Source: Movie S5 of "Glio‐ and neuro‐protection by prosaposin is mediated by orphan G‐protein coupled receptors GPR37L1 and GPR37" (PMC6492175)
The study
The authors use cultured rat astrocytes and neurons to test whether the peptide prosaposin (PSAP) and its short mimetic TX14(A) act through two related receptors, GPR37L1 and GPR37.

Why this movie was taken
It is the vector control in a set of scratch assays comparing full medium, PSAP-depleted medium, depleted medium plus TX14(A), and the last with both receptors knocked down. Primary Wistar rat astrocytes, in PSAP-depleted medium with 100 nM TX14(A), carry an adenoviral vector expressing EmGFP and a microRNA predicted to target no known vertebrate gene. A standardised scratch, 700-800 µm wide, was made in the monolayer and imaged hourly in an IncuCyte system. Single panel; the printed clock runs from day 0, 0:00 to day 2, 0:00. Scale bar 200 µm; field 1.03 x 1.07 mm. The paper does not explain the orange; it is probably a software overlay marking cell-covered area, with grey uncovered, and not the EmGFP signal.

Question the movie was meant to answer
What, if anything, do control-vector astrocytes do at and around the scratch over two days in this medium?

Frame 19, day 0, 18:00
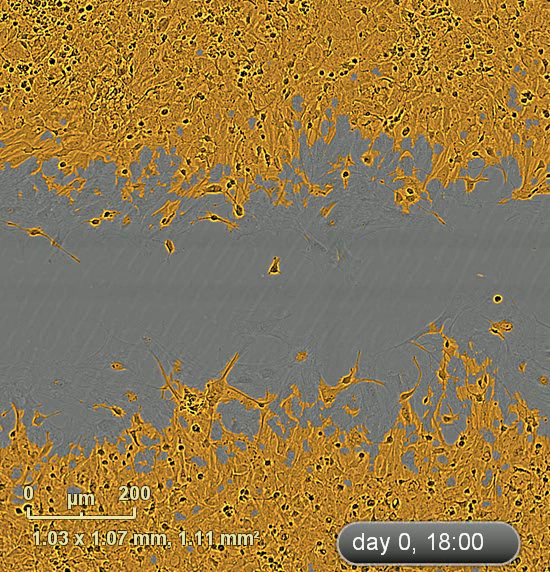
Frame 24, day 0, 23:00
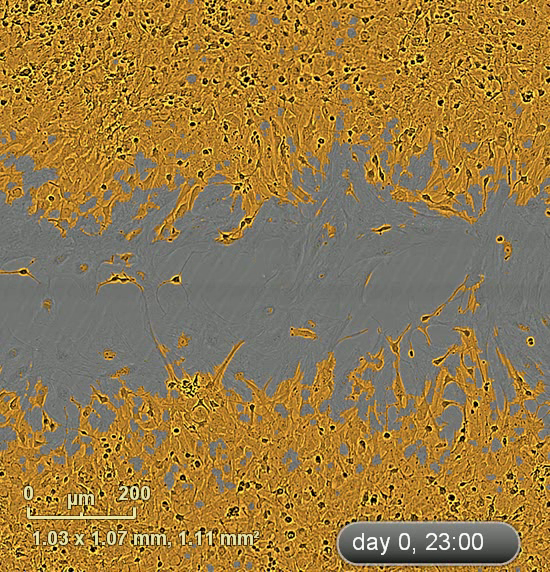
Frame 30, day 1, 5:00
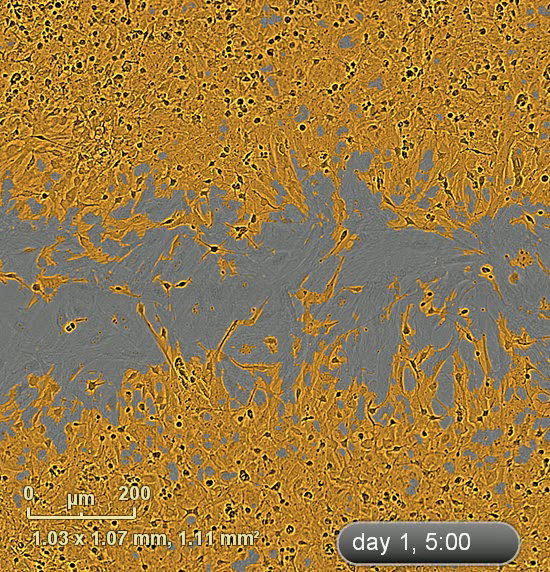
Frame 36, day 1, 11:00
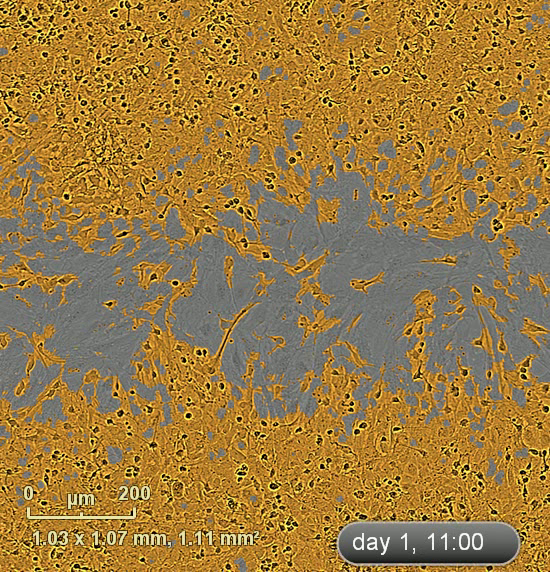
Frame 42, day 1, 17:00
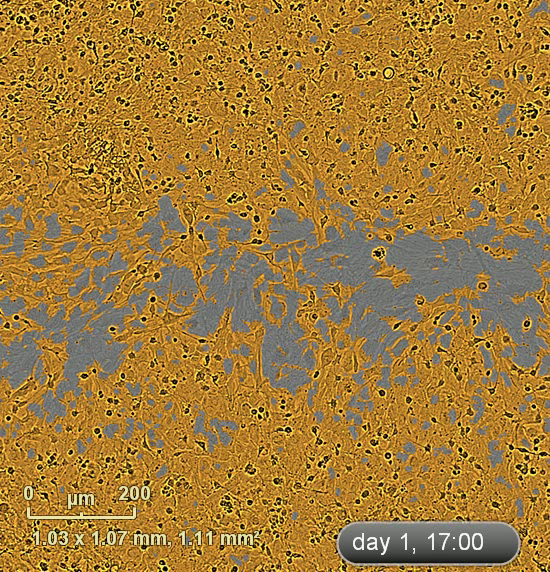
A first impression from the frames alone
A dense, tangled nest of cells emerges in the intact sheet, is carried toward the wound, then stops. Frames: a high-contrast knot of short interlaced cell outlines, roughly 100 µm across, is not obvious at 0:00. It is recognisable by about 15:00-18:00 and stays compact to the end. By eye it shifts toward the wound by very roughly 100 µm or more between day 0, 18:00 and about day 1, 11:00-13:00, then holds nearly the same position. The notes never mention it. Inference: if its cells are embedded in the sheet, it is a natural tracer. It would show that the deep sheet was dragged or flowed forward for about a day and stopped when flat cells had filled the gap, so closure was not only crawling at the edge. Its emergence is a separate puzzle. It could be local compaction in a converging sheet, a proliferating colony of progenitors or microglia, or a patch changing shape toward a process-bearing form.

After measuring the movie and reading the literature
Astrocyte sheet slides toward wound; nest forms separately
One tangled patch does appear inside the healing astrocyte sheet, but it is a poor marker because it changes and grows rather than riding along as one object; measured without it, the sheet about 95 µm behind the edge slides 50-61 µm toward the wound in all three movies where the wound closes and 12 µm or less in both where it does not.

What cannot be tested comes first. There is no cell marker, nuclear label, unwounded field or replicate well, so the nest's identity, cell division, and the cause of the sheet's motion remain open.

The reader saw a tangled knot in the upper sheet and proposed it as a natural tracer of a sheet dragged toward the wound. The knot is real, but it is one knot in one of five movies. It is recognisable at about 15 h and plain from 27 h. Its texture centroid moves by about 115-125 µm between 17 and 34 h, then holds. It does not stay compact: a streak of small cells precedes it, the dense tangle strengthens near its final place, and its area reaches 22,100 µm². The centroid needs about 5 px/h, while the image inside and beside it moves at about 1-2 px/h. Condensation or gathering of cells fits better than rigid transport. Against this, correlation inside the nest is weak, so a fast, reshaping group is not excluded. A textured patch at 0:00-4:00 may be its ancestor.

The sheet's movement can be measured without the knot. About 95 µm behind each movie's own initial edge, motion over 48 h sums to 61, 50 and 59 µm in the 3 closing movies (S5, S1, S3) and to 12 and -4 µm in the 2 that do not close (S2, S4). All nine thirds of the closing fields exceed all six of the non-closing fields, and planted shifts are recovered in all five movies. Bare plate is nearly still, and the upper and lower sheets move oppositely into the gap. Closure in these three wells was therefore not only crawling at the edge.

The stopping story is weaker. Flow fell to 2-3 µm per 6 h in S5 and S1, but S5 rebounded at 36-42 h and S3 was still moving at the end. In S5 slowing began while the mid-gap was almost wholly grey. That filling the gap stopped the sheet is not shown.

The paper reports receptor-dependent closure, with and without stressors, and unchanged cell counts. The passages and figures examined show neither the nest nor flow behind the edge. Velocity maps of scratched astrocytes already exist (PMC12901288), and epithelial sheets are known to flow. What is left is an association between deep flow and receptor condition, one movie per condition, which may merely follow edge advance. Nuclear tracking in replicate wells would test it; Iba1, GFAP, Olig2 and EdU staining would identify the nest.

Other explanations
1. Passive tracer carried rigidly (0.1). For: centroid path and plateau. Against: flow would take the frame-18 centroid only from y=85 to about 102 by frame 34, observed about 149-152; the patch reshapes and grows.
2. Small cells (astrocyte, progenitor or microglial) streaming over or through the slower sheet and gathering (0.45; overlaps with B). For: discrete dark cells in a line, frames 14-27; microglia survive shake-off (PMC3419615). Against: no marker; cells not linkable at 1 h.
3. Clonal proliferation (0.2). For: area rises about 2.5-fold from frame 25 to 49. Against: the paper reports very slow division. Mitoses not counted.
4. Same patch as at 0:00-4:00, transiently flattened (0.25). For: back-integrated flow reaches y about 54-61 at frame 1. Against: contrast lost at about frames 6-13 and backtracking fails.
5. Focus or display artefact making the nest (0.03): it is local and lasts over 20 frames.
6. Stage drift making the flow (0.01): static plate, opposed sheets.
7. Deep flow is merely a consequence of edge advance, with no separate receptor role (0.5). Cannot be separated: flow and closure go together in 5 of 5 movies.

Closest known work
Nearest: PMC12901288 (opened), PIV of primary astrocyte scratch assays with kymographs of speed by distance from the wound and time. Same method and kind of bulk motion; differs in perturbation (aquaporin-4, cytokines). Left as new: only the association of deep sheet motion with PSAP-receptor condition, in 5 single wells, and one unexplained nest. PMC5990758 (opened): MDCK sheets, velocity falls with distance from the front, advancing cells pull followers; no nest. PMC4109844 (opened): coordinated motion clusters in tumour and epithelial sheets, not visible knots. PMC3419615 (opened): residual proliferating microglia in shaken astrocyte cultures; possible identity only. No report of a growing nest behind an astrocyte scratch was found; these searches see titles and abstracts only, and other hits on PSAP receptors were not opened.

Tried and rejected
First texture measure did not isolate the nest; replaced by thin dark structures with round cells masked and row-normalised. Single-window nest tracking failed; replaced by ensemble correlation with mismatched-pair and planted-shift controls. Earlier advance figures measured from fixed frame rows (57-67 against -7 to 10 µm at y0=24) were replaced by rows at matched depth behind each movie's own edge, with column intervals. This fixed-row sum is not the path of one cell. The late margin values in a check are unreliable and unused. Whole-frame phase correlation was not used for drift. Dropped: 'stalls' as a general claim, because S3 did not.

